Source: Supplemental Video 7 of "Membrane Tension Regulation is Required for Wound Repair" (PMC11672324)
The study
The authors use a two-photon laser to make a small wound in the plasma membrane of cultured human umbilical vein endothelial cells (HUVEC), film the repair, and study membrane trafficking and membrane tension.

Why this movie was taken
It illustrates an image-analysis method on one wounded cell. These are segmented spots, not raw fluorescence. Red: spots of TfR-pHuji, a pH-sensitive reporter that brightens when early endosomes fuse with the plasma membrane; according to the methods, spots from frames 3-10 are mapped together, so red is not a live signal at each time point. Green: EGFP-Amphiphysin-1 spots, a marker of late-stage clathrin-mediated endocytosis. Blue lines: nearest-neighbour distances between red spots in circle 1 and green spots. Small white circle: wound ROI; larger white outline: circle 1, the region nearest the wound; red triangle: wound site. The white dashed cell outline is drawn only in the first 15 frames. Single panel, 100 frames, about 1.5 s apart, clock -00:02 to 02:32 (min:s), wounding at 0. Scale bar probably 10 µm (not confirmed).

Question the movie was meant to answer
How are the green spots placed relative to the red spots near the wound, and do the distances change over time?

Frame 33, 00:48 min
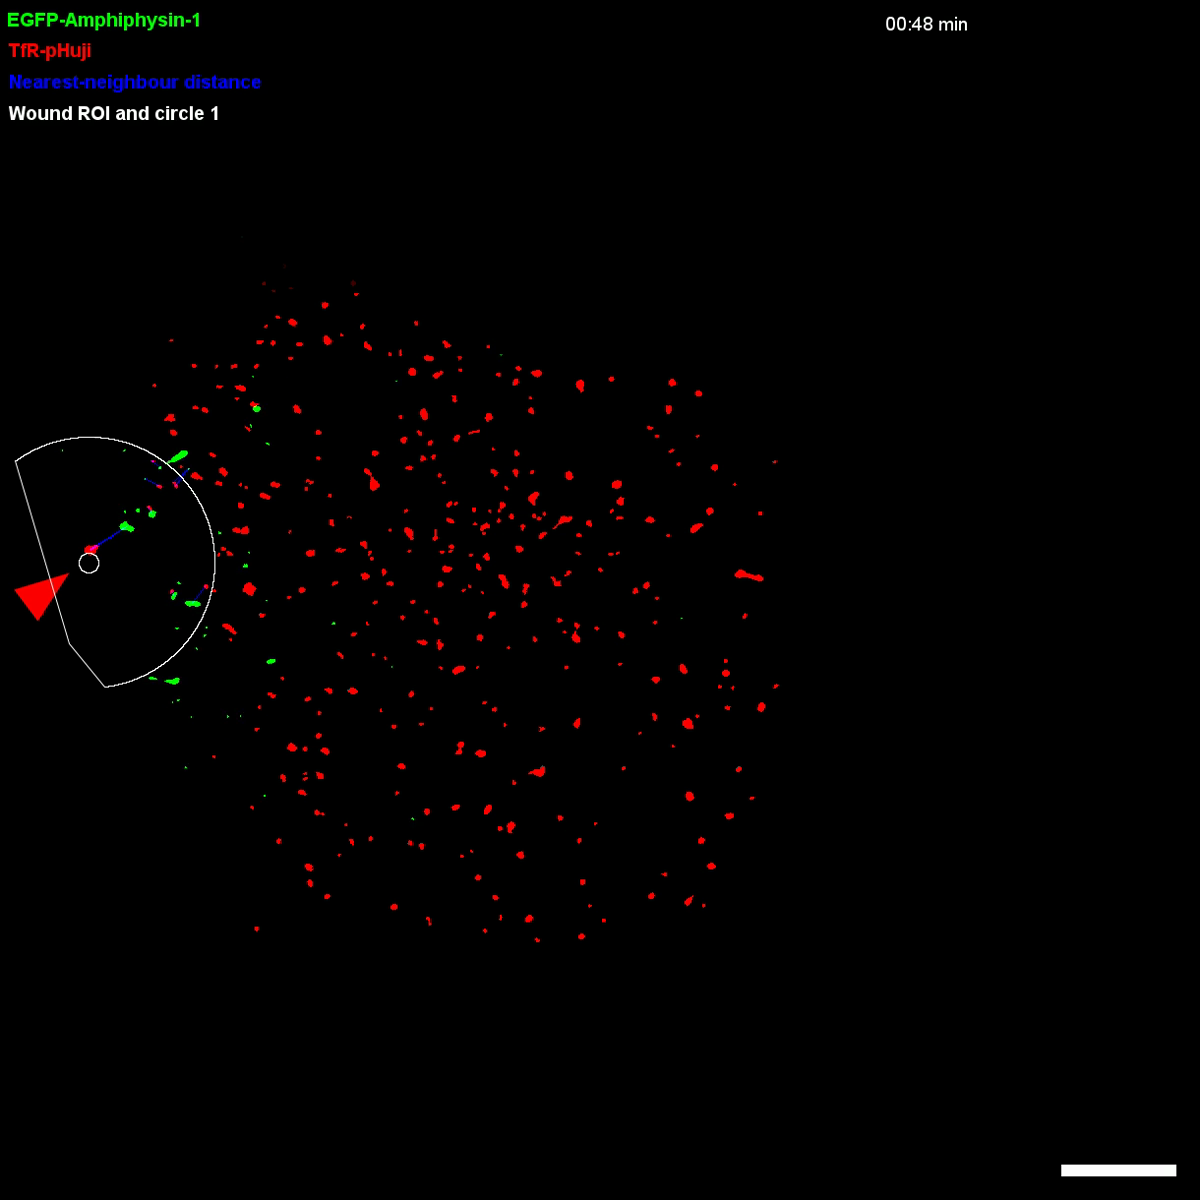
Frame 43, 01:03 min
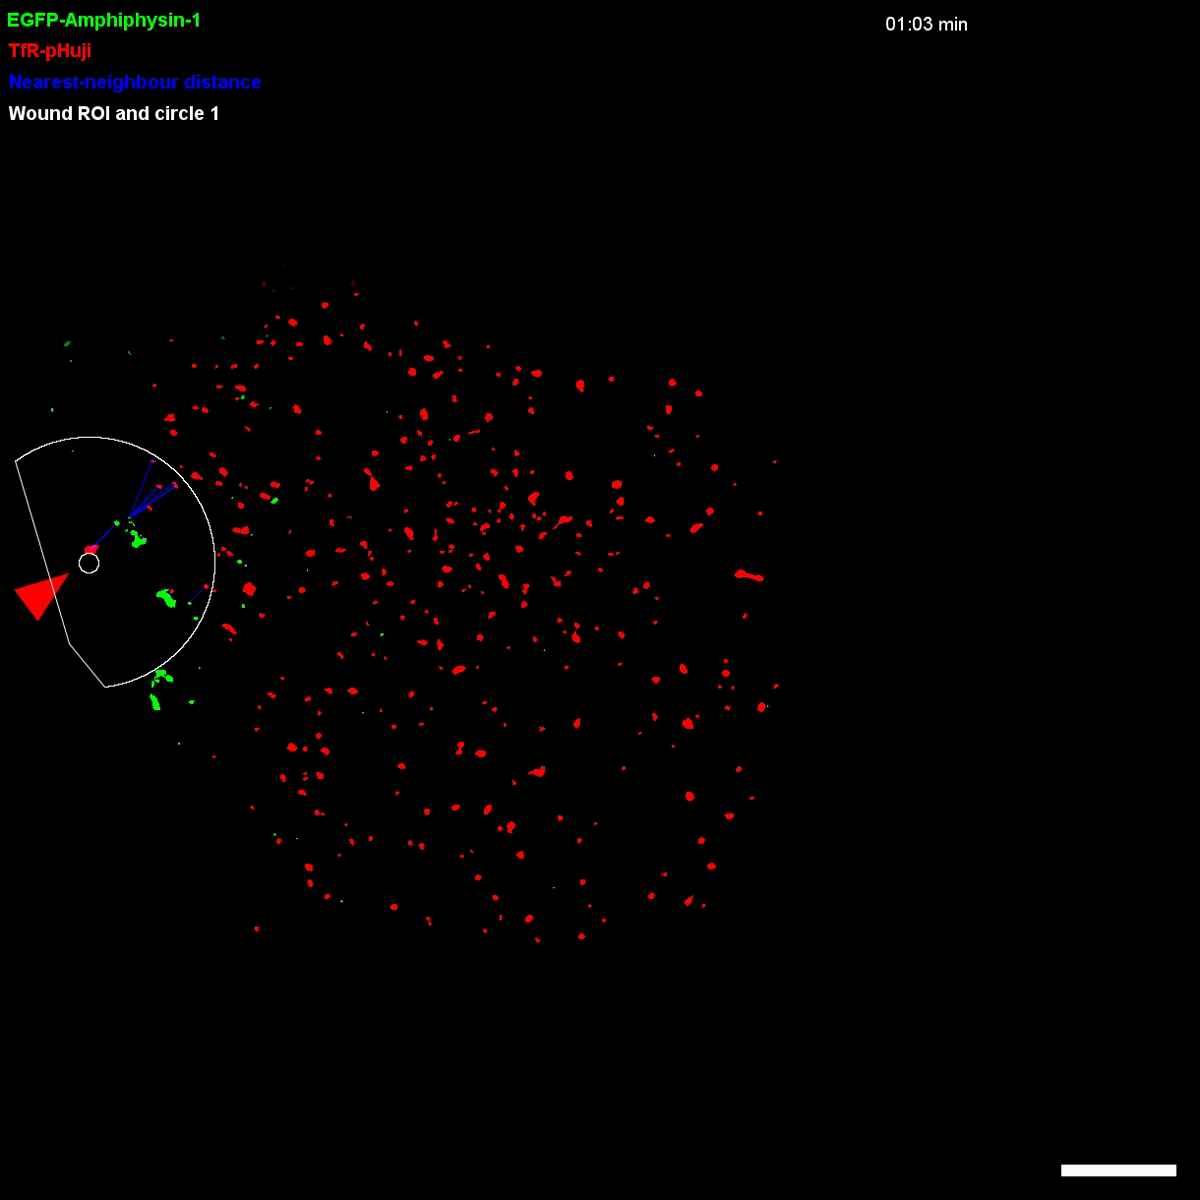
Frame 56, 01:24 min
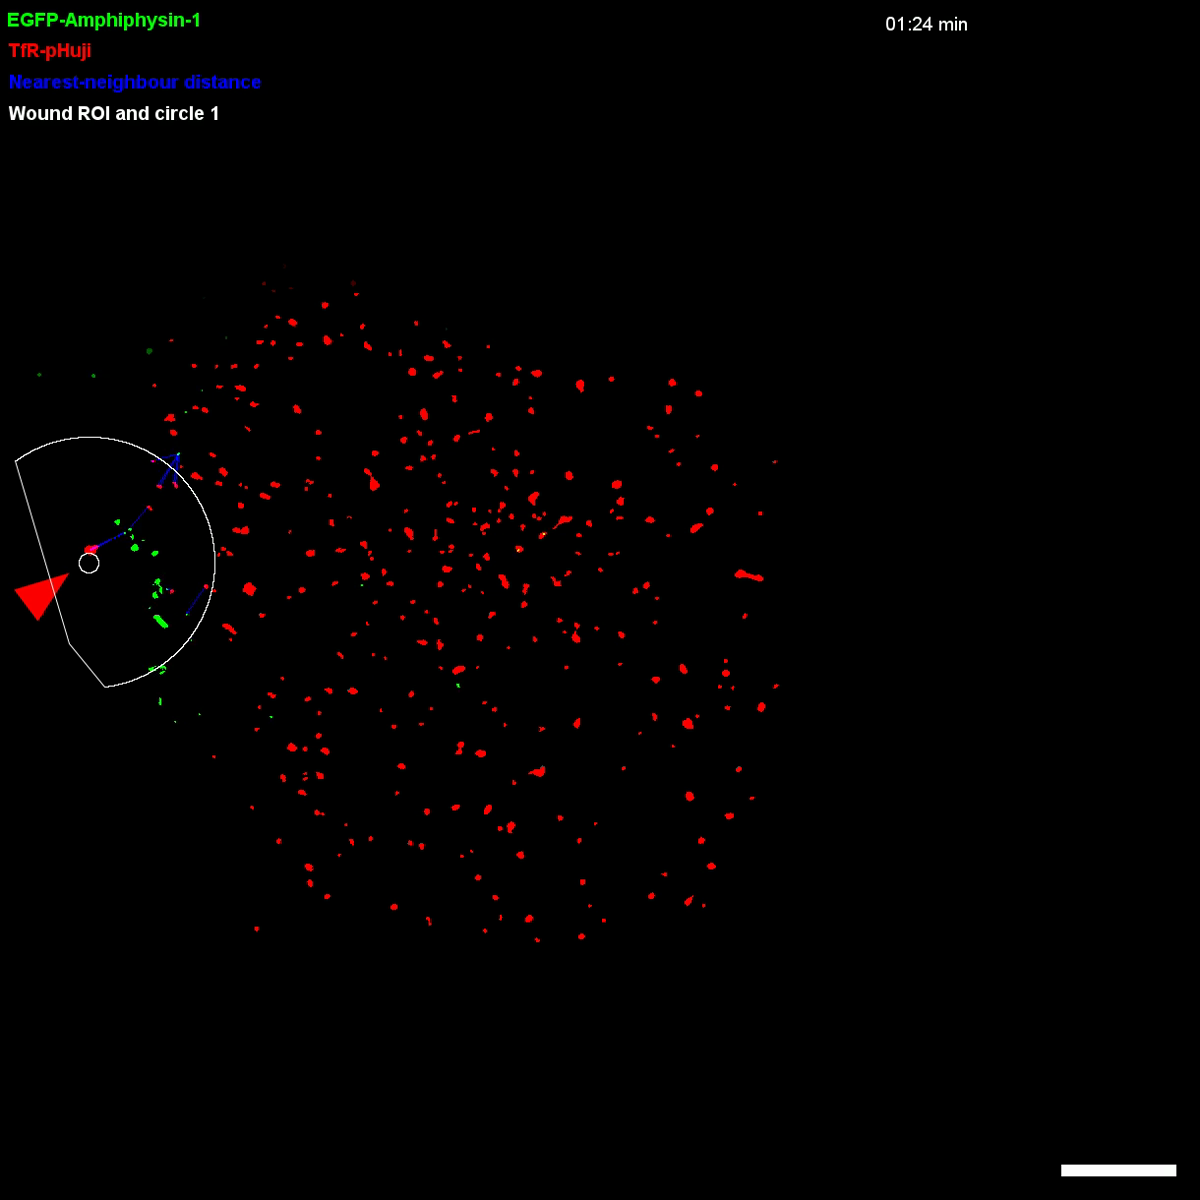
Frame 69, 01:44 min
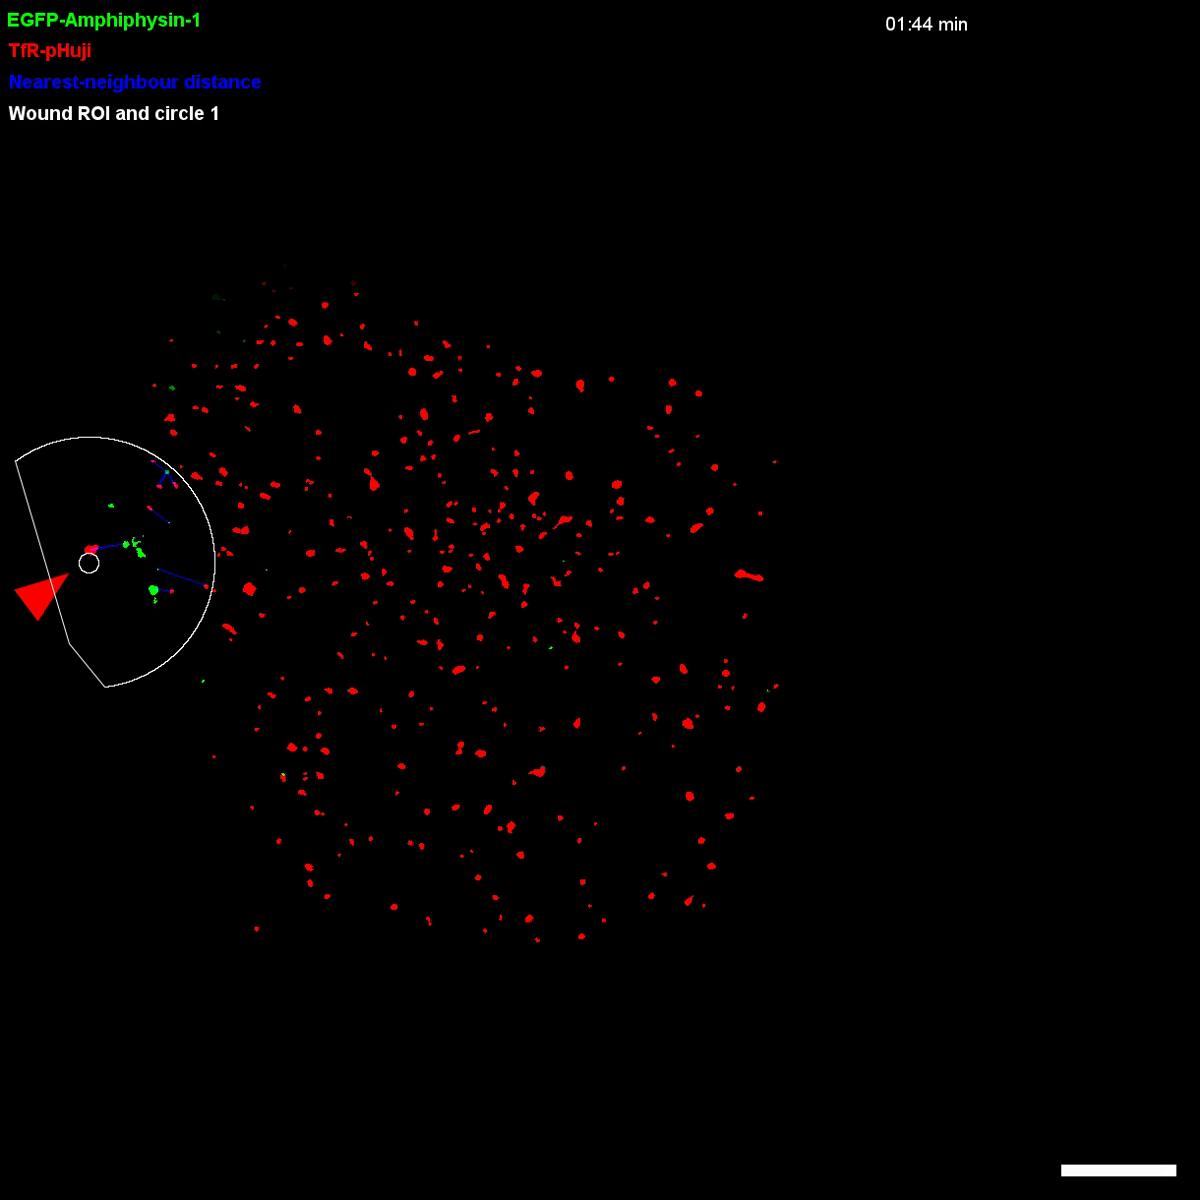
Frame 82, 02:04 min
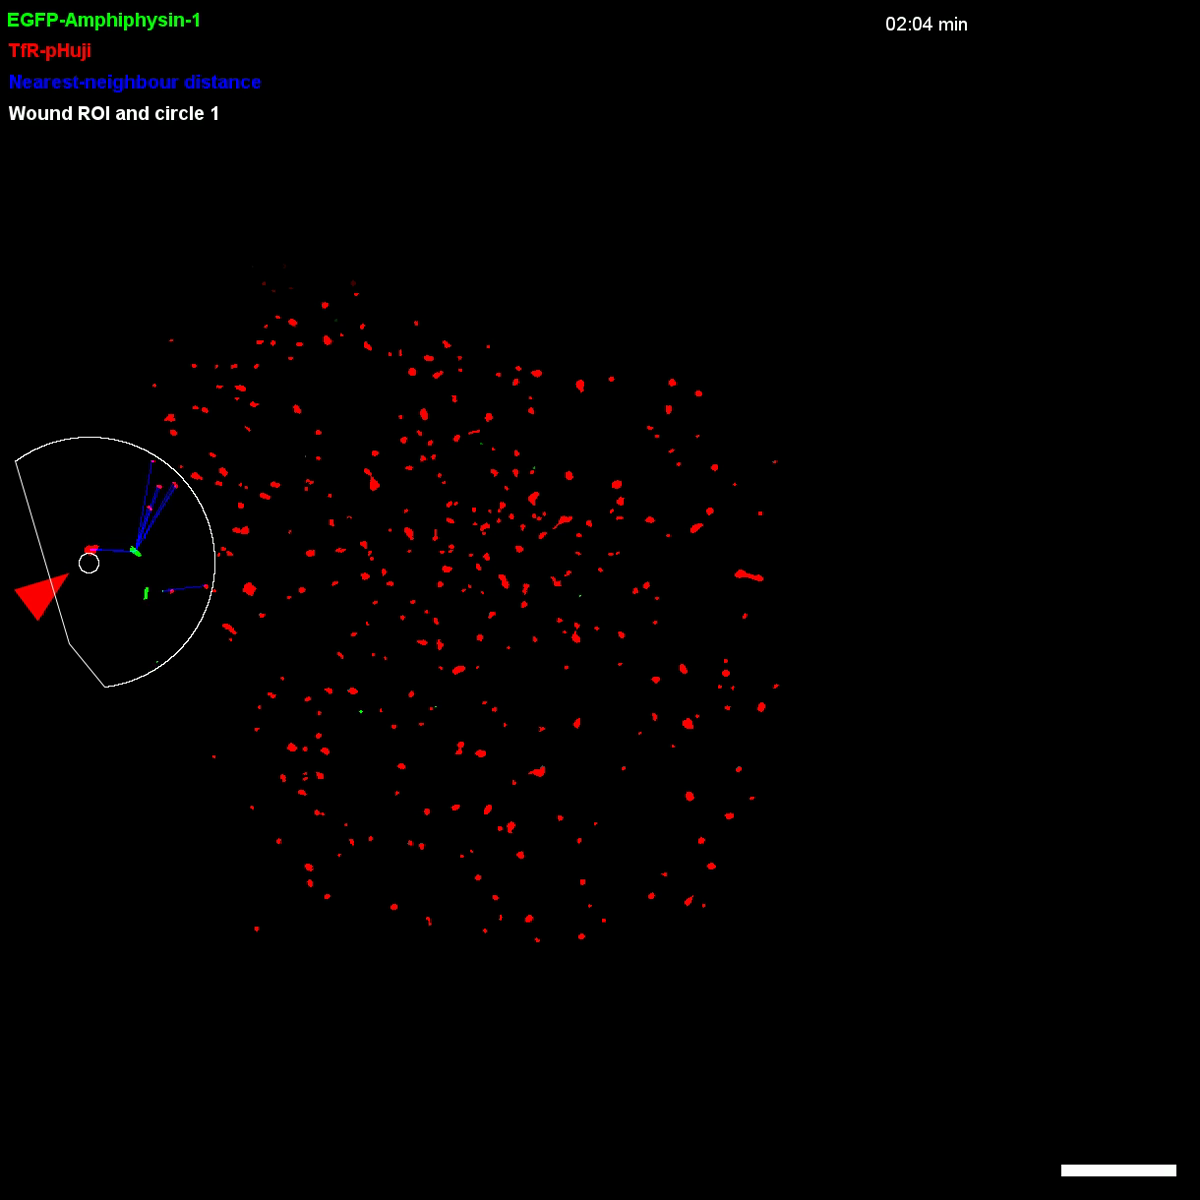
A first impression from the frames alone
The endocytic patches creep slowly toward the wound as they flicker. The notes call these patches nearly fixed. Estimated by eye from the contact sheets, both move inward. The inner patch lies about 0.4 circle radii from the wound at 42-73 s, about 0.3 at 129-143 s and about 0.2 at 152 s. The second lies roughly 0.8 radii away at 48 s, 0.65 at 63-68 s and about 0.5 at 143-145 s, though it is nearer 0.65 again at the end. Net approach is therefore about 2 µm over 100 s, assuming a 10 µm scale bar, while individual assemblies come and go within seconds. Such slow, shared displacement suggests that the membrane or cortex permitting endocytosis moves, through margin re-advance or cortical flow toward the wound, while pits turn over on it. Successive new pits forming nearer the wound would look the same. The TfR-pHuji map is static, so drift could also create false changes in distance to fusion sites.

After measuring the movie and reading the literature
Endocytic patches creep toward a healing wound
In one wounded blood-vessel cell, two patches of proteins that mark membrane uptake moved about 1.4 micrometres closer to the wound between roughly 55 and 150 seconds, but whether they were carried there or rebuilt closer could not be decided.

Whether the patches are carried or rebuilt closer could not be settled in the cell that shows the effect: Video 7 gives segmented spots only, with no live margin or actin.

The movement itself is real in that one cell. Around the wound, the inner amphiphysin patch goes from 4.9 to 3.1 µm and the lower from 7.5 to 5.9 µm. From frames 38-52 to 84-100, they shift 1.41 and 1.36 µm inward. The lower turns back slightly in the last bin. A third patch barely moves and in another direction, which argues against drift, but on four late frames only.

Evidence on mechanism conflicts. Inside Video 7, a radial pattern-shift test over frames 39-100 gives -0.26 px/frame (inner, CI -0.47 to -0.10) and -0.22 (lower, CI -0.62 to +0.01) at lag 4, close to the centroid slopes of -0.31 and -0.32. Fourteen of 21 long tracks also go inward. This favours carriage. But the inner shift is near zero at lag 2 and grows with lag, as biased turnover would produce, and mean blob steps are uninformative.

In 4 of 4 other cells measured, persistent spots within 20 µm are not carried inward (+0.02 to +0.16 µm/min), while an imposed 1.2 µm/min inward flow is detected in all four. In three of these cells the inner edge of the spot zone still moves inward by 2.5-6.5 µm, with partial reversal in Video 6; in the fourth, Video 5, by 1.6 µm while median spot radius moves outward. So zone advance can occur without carriage of spots lasting at least six frames. Shorter-lived spots are untested. New formation nearer the wound is directly visible as a shift in births in only 1 of 4 cells, so brightening or short-lived spots may explain the rest.

Margin re-advance, the reader's proposed driver, accompanies the spots clearly in 1 of 4 (Video 6), is unclear in Video 2, and is absent or opposite in Videos 5 and 1, where the measure is imperfect. It is untested in Video 7.

The paper reports where and when endocytosis occurs, not displacement; its 10 µm-wide rings would hide it, and Fig. S5 ends at 59 s. The nearest opened work asks flow or new assembly for actin at Dictyostelium wounds and finds new assembly (PMC9564287).

What remains is a confirmed small displacement in one cell, a similar zone advance in three others, and an open cause: biased turnover about 45%, flow about 35%.

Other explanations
(a) Slow membrane or cortical flow carrying the assemblies (about 35% for Video 7). For: pattern shift at lag 4, fr 39-100, is -0.26 px/frame (CI -0.47 to -0.10) inner and -0.22 (-0.62 to +0.01) lower; at lag 2 lower -0.28 (-0.61 to -0.11); centroid slopes over the same frames are -0.31 and -0.32. The control with added -0.35 shifted the fr 39-80 values by -0.32 to -0.36 px/frame. Median rates of long tracks are -0.18 and -0.26 px/frame. Against: inner lag 2 is near zero (-0.09, CI -0.23 to +0.12); blob-step means are -0.10 and -0.04 with CIs about +/-0.5, so they neither support nor exclude it; 0 of 4 other cells show it.
(b) Margin re-advance as the driver (compatible with both; untested in Video 7). For, 1 of 4: Video 6, margin 6.9 to about 2.4 µm while spots go 10.5 to 7.5 µm. Unclear, 1 of 4: Video 2, the 40% level falls 10.4 to 5.0 µm but later than the spots. Against, 2 of 4: Video 5 flat, Video 1 moves outward (4.0 to 6.5 µm). The 40% level is not a true membrane edge in Videos 1 and 2.
(c) Stage or cell drift (about 10%). Against: the third patch differs, on 4 frames only; red map and circle are static, so no good landmark.
(d) Loss of outer spots or thresholding alone (about 10%). For: explains part of the early drop. Against: inner edges advance.

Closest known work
Nearest opened: PMC9564287 (passages). In Dictyostelium it asks the same question, flow versus new assembly, for actin at a wound, sees no flow in TIRF and concludes de novo polymerisation; it notes that Xenopus oocytes do use cortical flow. Differs: actin at the wound within seconds, not endocytic patches in HUVEC over a minute or more. Left as new: slow inward shift of amphiphysin patches and of the endocytic zone edge in HUVEC.
PMC11672324 (source, opened): same cells and markers; reports location and timing, not displacement.
PMC10161044 (passages): same group's early-endosome exocytosis at HUVEC wounds; no moving endocytic zone in the passages read.
PMC8509258 (passages): review; exocytosis then endocytosis in repair.
PMC5558267 (abstract only): clathrin-mediated retrieval after Weibel-Palade body exocytosis, no wound.

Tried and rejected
My first version said new assembly was 70% likely and that spots refill an emptied strip; the counts (births 1 of 4; margin clear in 1 of 4) and the new pattern-shift test do not carry that. First mask cross-correlation: no consistent vector. A full-frame script returned nothing. Median spot radius moves outward in Video 5 (12.8 to 14.8 µm) and mean radius ends higher in Video 6 (14.3, 11.7, 14.7 µm). Video 2's outward motion is not wound-specific: 30-42 µm away it is +0.23 and +0.18 µm/min; Video 5 far spots read -0.11 then +0.22. The third patch also shifts at lag 4 early (-0.33, fr 26-60), so the pattern-shift test is not confined to the two patches. Positive controls in a check were run without the annotation mask. Step intervals in a check treat steps as independent. Video 3 not measured.

